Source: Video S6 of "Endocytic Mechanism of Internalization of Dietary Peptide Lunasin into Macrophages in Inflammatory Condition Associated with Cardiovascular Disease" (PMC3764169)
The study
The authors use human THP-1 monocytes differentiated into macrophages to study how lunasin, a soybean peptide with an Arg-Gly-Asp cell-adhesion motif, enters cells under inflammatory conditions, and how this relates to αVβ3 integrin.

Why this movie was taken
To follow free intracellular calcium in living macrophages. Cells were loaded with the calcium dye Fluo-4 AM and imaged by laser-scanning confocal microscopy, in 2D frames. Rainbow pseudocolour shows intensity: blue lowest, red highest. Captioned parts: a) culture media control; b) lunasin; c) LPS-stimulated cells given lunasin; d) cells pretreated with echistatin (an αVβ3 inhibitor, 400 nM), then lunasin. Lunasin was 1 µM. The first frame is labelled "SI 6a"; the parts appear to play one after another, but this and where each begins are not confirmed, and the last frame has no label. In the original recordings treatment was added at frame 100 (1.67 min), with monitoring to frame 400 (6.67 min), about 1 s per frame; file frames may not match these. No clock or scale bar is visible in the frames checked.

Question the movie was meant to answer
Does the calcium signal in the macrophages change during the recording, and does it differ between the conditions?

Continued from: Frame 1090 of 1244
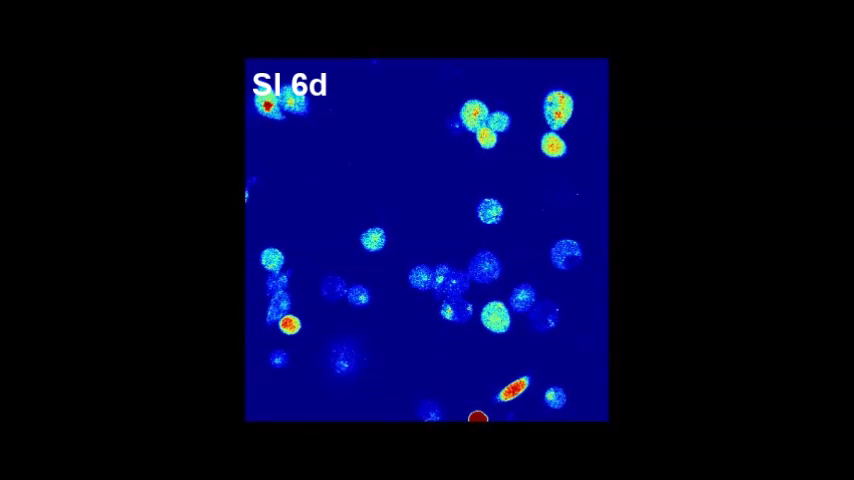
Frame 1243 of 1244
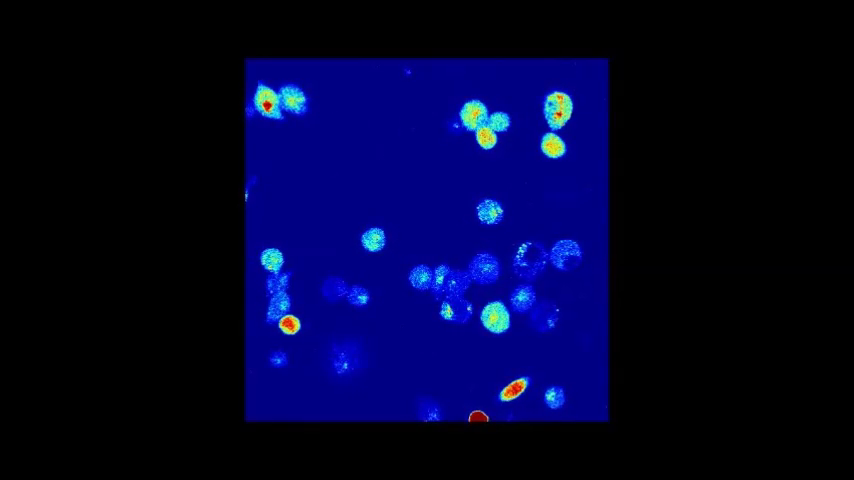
The echistatin-pretreated macrophages end the recording with resting calcium balanced: from the dim cluster to the spindle-shaped cell, nearly all hold their Fluo-4 level, with no spike-and-decay or wave.

The main event is an arrival. Between frames 1115 and 1141, a cell appears beside the notched dim cell, first as a small, faint patch. By frame 1167 it has shifted slightly and shows a wider outline, then it stays put. A floating cell settling into the optical section explains this better than a resident cell raising its calcium, as with the small newcomer in the LPS dish. Its bright spots around a dark, round interior are probably dye in organelles beside a vacuole or nucleus.

Across all four parts, no treatment produces a shared calcium change distinguishable from the disturbance in medium alone. Whole-cell spikes or oscillations appear in one cell after lunasin and three in the LPS-plus-lunasin dish, and in none here or in medium. That order would fit a small αVβ3-dependent effect, but the events are too few to show one. No stimulus known to raise calcium is shown, so how many cells could respond is untested, and events shorter than about 4 s could have escaped.

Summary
THP-1 macrophages keep cytosolic calcium low by balancing leak against pumping; receptor-driven store release would normally raise Fluo-4 signal within seconds. Four dishes appear in turn: medium (frames 1 to about 310), lunasin (about 313–622), LPS plus lunasin (about 625–931) and echistatin plus lunasin (about 934–1243). With even scaling, each part lasts about 6.7 min. A disturbance about 70 frames into each part (70–73, 379–385, 691–694, 1003–1006) probably marks addition.

Most cells kept their own Fluo-4 level, drifted slowly, or dimmed at that disturbance and partly recovered. The typical dimming was about 30% in medium and LPS and 10% in the other two dishes, so it is probably focus and flow. Saturated cells were swept away in the lunasin and LPS dishes. Against this background a few cells signalled. In lunasin, one dim cell spiked near 466 and its neighbour flashed locally near 562 and 589. With LPS plus lunasin, a dim cell spiked near 745 and 820, the brighter cell of a touching pair surged repeatedly from 706 onward, and a corner cell rose briefly near 850. Medium showed only two faint local flashes in one cell (163, 214), and echistatin none. Small cells probably settled into view at 733–736 (LPS) and 1115–1141 (echistatin).

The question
Calcium does change in individual macrophages, but no condition gives a shared response. Medium alone produces the step at addition, so that step is not a peptide effect (70–79). Lunasin gives one whole-cell spike among about 30 cells, nearly two minutes after addition (466). The LPS-plus-lunasin dish is the most active, with three cells spiking or oscillating, all seen after addition (706–931). Echistatin-treated cells show neither (934–1243).

The movie answers partly. It argues against a large, sustained, shared rise, and hints at sparse activity when αVβ3 is unblocked. The few cells involved, one field per condition, no LPS-only dish and no positive control mean the hint could be chance, and that LPS and lunasin effects cannot be separated. Events shorter than about 4 s could be missed.

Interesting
1. Isolated cells fire. The whole-body spikes of the dim cells rise within about 4 s and clear in roughly 12–25 s (466, 745, 820), and one LPS-treated cell oscillates with a period near 20–27 s (706–802). I am confident these are calcium events, because neighbours stay steady, but not of the trigger. ATP released after LPS (reported in THP-1 cells, PMC3618444) is a candidate, and Fluo-4 loading itself can induce spikes in neurons (PMC2835761). Apyrase, an LPS-only dish and a genetic calcium sensor, with spikes counted across replicate fields, would test this.

2. Saturated macrophages are prominent among those lost at addition (379–385, 691–694). High Fluo-4 may mark injured, weakly attached cells, more common after LPS. Confidence is moderate for detachment and low for an LPS effect, since other saturated cells stay. Annexin V, a viability dye and detachment counts across replicate dishes would test this.

3. The lunasin dish was already changing before addition: its brightest cells lost up to about 35% (313–379), unlike the near-flat median in the other dishes, while in the LPS dish neighbours drifted in opposite directions (625–691). I am sure of the drift but not of its cause; dye export, bleaching or calcium settling could contribute. Probenecid, which blocks anion transporters, with ratiometric Fura-2 and a focus lock would separate these.

